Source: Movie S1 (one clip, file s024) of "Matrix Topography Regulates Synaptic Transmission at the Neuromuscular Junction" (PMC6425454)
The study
The authors grow mouse myoblasts (primary cells or the C2C12 line) into myotubes on Matrigel-coated plastic (PUA) that is flat or has grooves 200 or 1600 nm wide. Neurospheres of mouse cortical neural stem cells are placed on top and cultured together for about a week. Control cultures have myotubes only.

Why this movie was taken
It belongs to a set testing how the cultures respond to glutamate (an excitatory neurotransmitter) or curare (tubocurarine, which blocks acetylcholine receptors). The file carries no caption, so the cell type, groove width, drug and presence of neural cells are not certain; the substrate is probably grooved. It is a single panel of plain light microscopy through an inverted microscope, with no fluorescent marker; the pink tone is not a label. The paper gives 30 frames per second for recording. Many frames in this file are repeats. A small clock at top right is hard to read. No scale bar is visible.

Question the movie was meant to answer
Do the myotubes move, and does any movement change during the recording, when, and where in the field?

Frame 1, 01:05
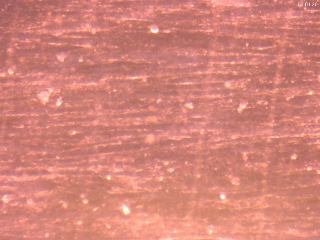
Skeletal myotubes, the multinucleate fibres formed when myoblasts fuse, make up most of this culture. They lie side by side as long, nearly parallel strands crossing the whole field, an order that fits contact guidance by a grooved Matrigel-coated surface, though the grooves themselves cannot be made out. The small, bright, rounded bodies scattered over the layer are probably loosely attached, dying or unfused cells. No intact neurosphere or neurite network can be identified, so this frame cannot show whether neural cells are present.

In a working nerve-muscle culture, glutamate excites neurons, and motor-type neurons release acetylcholine onto nicotinic receptors on the myotube. The membrane depolarises, the sarcoplasmic reticulum releases calcium, and actin and myosin shorten the fibre. Curare blocks those receptors, so it should stop nerve-driven twitching. Myotubes in other cultures can also twitch spontaneously without nerves, and curare would largely spare that activity, so a drug-linked change would be more informative than movement alone.

For now the layer looks continuous and attached, with no obvious detachment or hypercontracted, balled-up myotubes. One still cannot tell resting fibres from twitching ones. Contraction should appear in later frames as strands shortening and returning, carrying the rounded cells on them along the fibre axis.

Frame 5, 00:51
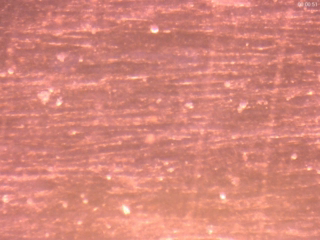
The myotubes lie in the same places in both images, with the cluster on the left and its neighbours at the same spacing along the fibre axis, so no fibre has torn loose or pulled up into a contracture. That is all the pair can show. The opening image carries a clock reading past one minute while this one reads 00:51, so the two are out of order and do not bracket a real interval.

The faint rounded body at the lower right also has a different outline in the two images, another sign that they come from separate times. Two isolated views cannot tell resting fibres from twitching ones. In cultured myotubes the sarcoplasmic reticulum releases and takes back calcium within each twitch, so a rhythmically active fibre could be caught at any point of its cycle. The timed record of muscle activity starts here, at 00:51.

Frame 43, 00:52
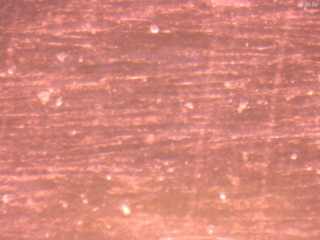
One myotube is already contracting, by very little. It is the fibre passing just above the paired rounded cells at the centre, running from a bright stretch on the left toward the uppermost of the larger rounded clumps on the right. Across about 1.3 seconds it is long, short, long and short again at four successive moments. When it shortens, its left part slides right and its right part slides left, so the fibre draws in toward its own middle, as actin and myosin working within it would do. The movement is less than a thousandth of the field's width, too small to catch by eye.

The rest of the layer is still: the cluster on the left and the cells at the lower right keep their spacing along the fibre axis. This fibre therefore has working contractile machinery and is probably releasing calcium repeatedly, while most others rest or move too little to resolve. What excites it cannot be told from movement alone.

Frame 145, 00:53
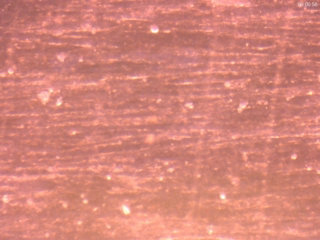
The central myotube keeps shortening and relengthening, and over the first five seconds its movement fits a steady rhythm of about one cycle per second. A second fibre, the stretch at the left edge of the layer just below the cluster of rounded cells, also moves rhythmically, a little more slowly. Two neighbours in the same medium keeping different time suggest that each is paced separately, by its own membrane and calcium cycling or by its own nerve input, and that they are not following one common drive.

The clock reads 00:56 here, about 3.4 seconds after the last note. New images arrive only about 2.4 times a second, so a faster true rate, such as 1.4 per second, could look the same. Elsewhere the rounded cells keep their spacing and no strand moves detectably. Most of the layer is therefore quiet or nearly so, but not because this culture as a whole lacks working sarcomeres.

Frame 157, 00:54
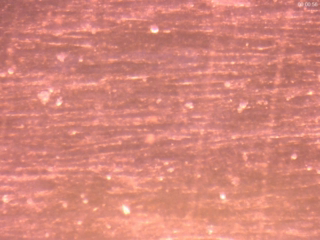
The myotubes show no resolvable contraction between these two moments, which are successive new images about 0.4 seconds apart, both at clock second 00:56. The central fibre goes from the middle of its range to slightly longer, a step too small to separate from noise, so the pair falls on a quieter part of its cycle. The fibre at the left edge also changes little.

This is what a fibre cycling about once a second should sometimes do: at 2.4 images a second, some pairs catch it between shortening and rest. The cluster on the left and the cells on the right keep their spacing, so the rest of the layer remains still. The pair neither weakens the case for rhythmic twitching nor says what drives it.

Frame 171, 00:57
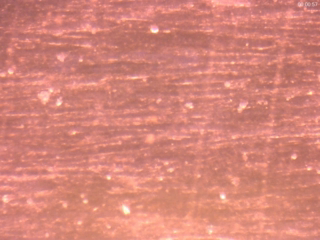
The central myotube shortens. Between these two images, about half a second apart, its two ends draw toward its middle by close to its full stroke, the long-to-short half of its roughly one-second cycle. The fibre at the left edge swings too. On the right, the rounded cells above and below the long strand keep their spacing along and across the fibre axis, so that strand is not contracting detectably.

The extreme lower right corner of the layer also begins to darken slightly while the cells there stay put. Something entering the light path, such as a hand, a pipette or a change in the fluid surface, would do this; the muscle would not. If it marks addition of a drug, this would be the moment to watch for a change, but the movie does not say so. The beating fibres were active before it began.

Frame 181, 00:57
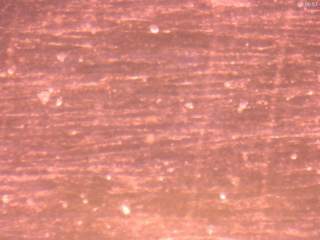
This pair adds no observation of the muscle, because the same image is stored again: the clock stays at 00:57 and the central myotube is caught at the same short point of its cycle in both. Its unchanged length is not a held contraction, and the still rounded cells in the centre and lower right are not new evidence of quiet.

The reading therefore stays where it was. One central fibre and one at the left edge are cycling, and the rest of the layer shows no movement large enough to resolve. Whether the pacing comes from nerve input or from the muscle itself remains open.

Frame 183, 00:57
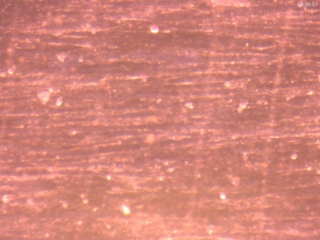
The central myotube relaxes. In this pair, which holds two different images about 0.4 seconds apart, its ends move back out from the short to the long position, probably as the sarcoplasmic reticulum takes calcium back up and myosin lets go of actin. The left-edge fibre swings back as well. On the lower right, the rounded cells keep their spacing and the long strand above them holds its course.

The lower right corner now darkens clearly, by about 4 per cent, and the rest of the field dims very slightly. The cells beneath do not shift, so this is probably an object or the fluid surface changing the light. It could accompany handling or a drug addition, but nothing in the movie identifies it. The central fibre's stroke is as large as before.

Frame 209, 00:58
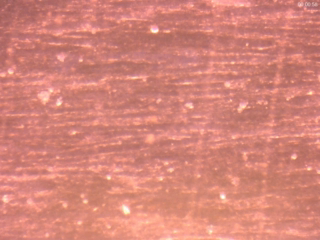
The central myotube completes another contraction: over about 0.9 seconds it goes from long to short and back to long, its ends drawing toward the middle and returning. On the lower right, the rounded cells on either side of the long strand keep their spacing along and across the fibre axis, and the cluster on the left is still, so the twitch stays within this one fibre and its immediate neighbours.

The dark patch at the lower right corner persists and then begins to lift during the same second. The fibre beats through it with undiminished stroke. If the shadow came from someone adding fluid, that handling did not interrupt the rhythm at once; if it was only a passing object, no effect is expected. Stillness elsewhere cannot be put down to failed contractile machinery throughout the culture.

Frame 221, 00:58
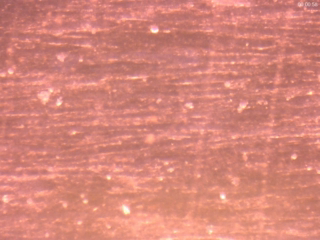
The central myotube moves from its long position part of the way toward its short one between these two successive images, about 0.4 seconds apart, as the next cycle begins. The fibre at the left edge changes little. On the lower right, the rounded cells beneath the long strand keep their spacing, and the left cluster is still, so no wider group of fibres joins in.

The lower right corner has returned to its earlier brightness, so the darkening lasted under two seconds, from 00:57 to 00:58. The cells there sit where they did before, which means that whatever caused it neither washed cells away nor tugged the layer. The rhythm of the central fibre continues across it. One pair cannot show whether its rate has changed.

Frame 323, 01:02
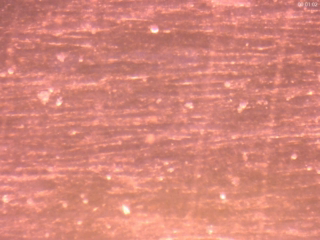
The central myotube keeps contracting through these four seconds, as the clock advances from 00:58 to 01:02. Its ends draw in and spread out repeatedly at about one cycle per second, with the same stroke as before the corner darkened. The fibre at the left edge also keeps moving at its own slightly slower pace, so the two are still not locked together.

If the brief shadow marked glutamate or curare being added, neither fibre sped up, stopped or weakened within the following seconds. In one rat nerve-human muscle co-culture, tubocurarine halted contractions immediately and glutamate raised their frequency (PMC7599749), so an unchanged beat would argue for muscle-paced activity; but drug addition here is only a guess. Elsewhere, including around the long strand at the lower right, the rounded cells keep their spacing at each moment sampled, and those fibres are quiet or move too little to resolve.

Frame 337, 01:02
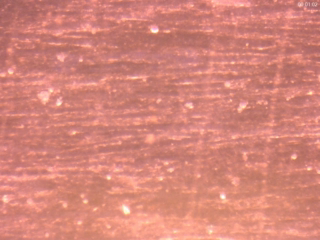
The central myotube relaxes between these two images, which are successive and less than half a second apart. The fibre that carries the bright stretches just above the paired rounded cells lengthens from a partly short to a long position, its ends moving outward. The paired cells and the smaller cell beside them do not follow. They lie beside the contracting fibre and not on it, so it exerts little pull across its neighbours.

The fibre at the left edge also shifts in this interval. Both movements stay confined to narrow strips along single fibres, which fits separate excitable cells each shortening within a layer held by its adhesions. The clock stays at 01:02, so this adds one phase of a continuing rhythm and says nothing new about its cause.

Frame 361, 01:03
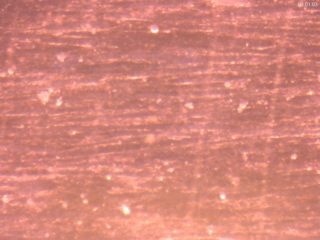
The central myotube shortens and starts to lengthen again as the clock ticks from 01:02 to 01:03, its ends drawing toward the middle in one image and part of the way back in the next. The paired rounded cells below it and the rounded cells elsewhere keep their spacing along and across the fibre axis, so the contraction is still confined to this fibre. The left-edge fibre swings once over the same time.

The cycle has now run in this fashion since 00:51, with no sign of slowing. The calcium that drives each shortening must be cleared in well under a second for the fibre to relengthen before the next. Most other fibres remain below what can be resolved, so excitation, or the maturity needed to respond to it, is probably uneven across the culture. Nerve input and self-pacing both remain possible.

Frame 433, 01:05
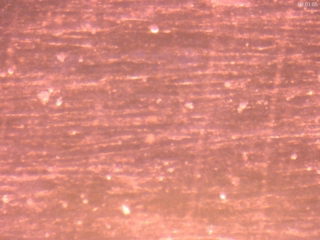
The central myotube goes on twitching as the clock moves from 01:03 to 01:05, with a clear shortening and relengthening late in the interval. Its right end reaches toward the uppermost of the three larger rounded clumps, and the two lower ones, like the cluster on the left, stay still. The fibre at the left edge moves too, again out of step with the central one.

The strands between and below the clumps neither shorten nor bow, so neighbouring fibres are not recruited even where they lie close to an active one. This fits myotubes that remain electrically separate, each excited on its own. Near the end of the interval the faint rounded body at the lower right starts to change outline, which may be the first sign of a slow change in that cell. The twitching has neither started nor stopped here, so no drug effect can be claimed.

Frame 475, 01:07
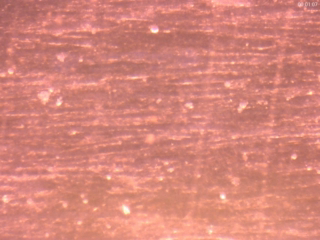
The central myotube makes one of its fullest contractions early in this interval, then relaxes, as the clock moves from 01:05 to 01:07; later images catch it near the middle of its range. The fibre at the left edge swings by its usual amount. The paired rounded cells and the smaller cell beside them do not follow the beat, and neither does the kinked fibre edge to their upper left, so the pull stays along the active fibre.

The stroke is no smaller than in the first seconds, so there is no sign of fatigue or of a receptor block taking hold. At the lower right, the faint rounded body continues to change outline gradually, without moving along the fibre axis. This is too slow and too local to be a twitch, and could be an unfused or dying cell rounding up. The source of pacing in the two beating fibres remains unknown.

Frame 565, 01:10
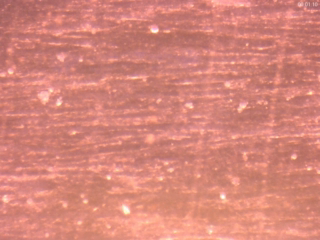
The central myotube keeps its beat as the clock moves from 01:07 to 01:10, shortening clearly twice in the first second and a half, after which the images happen to fall near mid-cycle. The rhythm is still about one per second, so this flatter stretch reflects when the images were taken and not a pause. The fibre at the left edge also continues, slightly more slowly.

On the lower right, the rounded cells above and below the long strand keep their spacing and that strand holds its course, so the largest visible fibre there is not contracting enough to resolve. The faint rounded body beside it goes on changing outline and is now most of the way to a rounder form. A steady beat in two fibres beside a silent majority suggests uneven excitability or maturity. No start or stop has appeared that would point to a drug.

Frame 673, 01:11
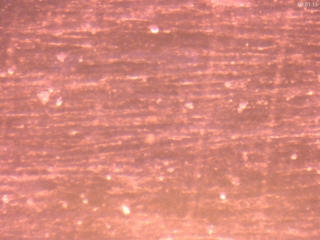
The central myotube still contracts about once a second as the on-screen clock runs from 01:10 to 01:13 (the frame's own clock, not the labelled 01:11). Its ends close in and spread apart repeatedly, while the paired rounded cells just below and the blurred body further down stay in place. The left-edge fibre keeps its own, slightly slower rhythm.

Their independence continues to argue against one common drive, such as a shared burst of nerve activity. Separate nerve inputs are not excluded, but self-paced myotubes would behave in just this way, and in engineered muscle aneural constructs twitch too and curare does not reduce it (PMC4605379). The faint rounded body at the lower right has almost finished its change of outline, about eight seconds after it began. The two fibres show no sign of responding to that neighbour.

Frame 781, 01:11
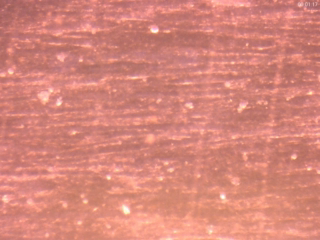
The central myotube continues to twitch at close to one cycle per second as the on-screen clock runs from 01:13 to 01:17 (the frame's own clock, not the labelled 01:11). It opens with a shortening as full as any so far, so neither the stroke nor the rate has faded after 26 seconds. The fibre at the left edge is still active as well, below a cluster of rounded cells that does not move with it.

The kinked fibre edge left of centre and the small cell below it keep their places, so the movement remains limited to two narrow strips. Each beating fibre must be renewing its calcium stores and ATP fast enough to sustain this pace. The rounded body at the lower right has settled in its rounder form. With the beat unchanged throughout, nothing here looks like the onset of glutamate excitation or curare block.

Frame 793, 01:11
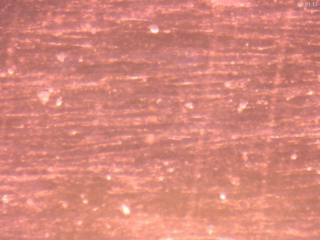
The fibre at the left edge of the layer shifts between these two images, one of its larger swings, while the central myotube changes little. The pair is under half a second apart, at clock second 01:17. That one fibre moves while the other is nearly still shows again that the two beat independently.

The clustered rounded cells just above the moving fibre keep their spacing and their distance from the kinked fibre edge, so the fibre pulls along its own length and hardly at all on what lies beside it. Whether the left fibre is shortening or relengthening here cannot be told, because only part of it lies in view. The event adds one more cycle to a steady record and does not reveal what paces it.

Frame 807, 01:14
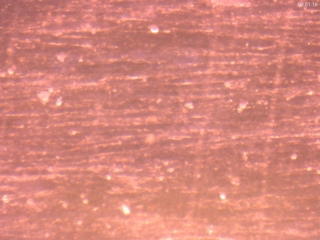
The central myotube shortens as the on-screen clock ticks from 01:17 to 01:18 (the frame's own clock, not the labelled 01:14). Its active stretch includes the thin fibre edge running up to the uppermost of the three larger rounded clumps. That clump follows the beat very slightly, moving in toward the fibre's middle, so it is probably attached to the contracting fibre or lies on top of it. The two lower clumps show no such link.

The left-edge fibre swings back in the same interval. The clump acts as a natural marker, and its small travel shows why this contraction is easily missed: adhesion along the fibre and to its neighbours probably keeps the shortening well under one per cent. The rhythm persists, so these fibres have working sarcomeres and are being excited repeatedly, from within or by nerve.

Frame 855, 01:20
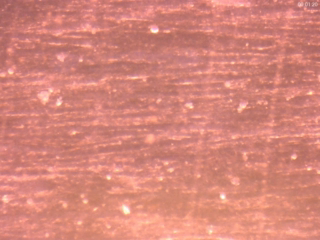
The central myotube is still cycling when the recording ends. As the on-screen clock moves from 01:18 through 01:19 to 01:20, it lengthens, shortens and lengthens again, and the last two images fall near mid-cycle. The fibre at the left edge changes little in these four images. The paired rounded cells near the centre and the blurred body below keep their spacing, so the rest of the layer stays still to the end.

From 00:51 to 01:20 the central fibre has kept roughly one beat a second with no lasting change in stroke. The quiet majority and the beating pair share the same medium, so a drug in the bath alone does not explain the difference. Curare would spare self-paced fibres while silencing nerve-driven ones, but missing nerve contact and uneven maturity would give the same picture. With no change over time, none of these can be chosen.

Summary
Myotubes, probably aligned by grooves beneath the Matrigel, form a continuous layer of near-parallel strands. In a working nerve-muscle culture, glutamate excites neurons, and motor-type neurons release acetylcholine onto muscle receptors. The muscle membrane depolarises, the sarcoplasmic reticulum releases calcium, and actin and myosin shorten the fibre. Curare blocks the acetylcholine step but largely spares twitching that starts in the muscle itself; in engineered muscle it lowered twitching only where motor neurons were present (PMC4605379).

Only shortening can be seen without a reporter, and two fibres show rhythmic movement of less than a thousandth of the field's width, too small for the eye. One crosses above the central paired cells toward the uppermost right-hand clump; its two ends draw toward its middle about once a second, as a contracting fibre should. The other lies at the left edge below the rounded-cell cluster and moves every 1.1 seconds or so; its direction is not resolved. The two are not in step. The rest of the layer neither moves detectably, balls up nor detaches. The clock runs continuously from 00:51 to 01:20, about 29 seconds; the opening image is out of order. New images come only about 2.4 times a second, so faster true rates, such as 1.4 per second, could look the same.

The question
Yes, but only two myotubes move detectably, and no lasting change in their movement is seen. The central fibre's stroke and rate are alike at the start, at 01:02, 01:10 and the end. Between 00:57 and 00:58 the lower right corner darkens by about 4 per cent and recovers within two seconds. It could be handling, a fluid change or a passing object; both fibres beat on with similar stroke. The left cluster, the central paired cells and the cells around the long strand at lower right stay in place throughout, so other fibres are quiet or move less than can be resolved. The movie does not show what paces the two fibres or why the others are still. Self-paced twitching, separate nerve inputs, receptor block of only the nerve-driven fibres, and uneven maturity all remain possible.

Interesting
1. Two nearby myotubes keep different time. This suggests independent pacemaking in each fibre, with separate nerve inputs as the alternative. I am confident of the two rhythms, unsure of their source. Blocking action potentials with tetrodotoxin, then acetylcholine receptors with curare, during fast uncompressed imaging with a calcium reporter would separate these and settle the true rates.

2. A faint rounded body at lower right becomes rounder between about 01:05 and 01:13, then stays so. The change is gradual and local. It could be an unfused or dying cell rounding up, or slight tilting. I am confident of the change, unsure of its cause. A viability dye and focal stacks would test this.

3. Faint bands cross the right half of the layer roughly perpendicular to the myotubes. They could be cells or processes beneath the muscle, or substrate features. Confidence that they are cellular is low. Focal stacks and staining for neuronal tubulin, myosin and nuclei would test this.

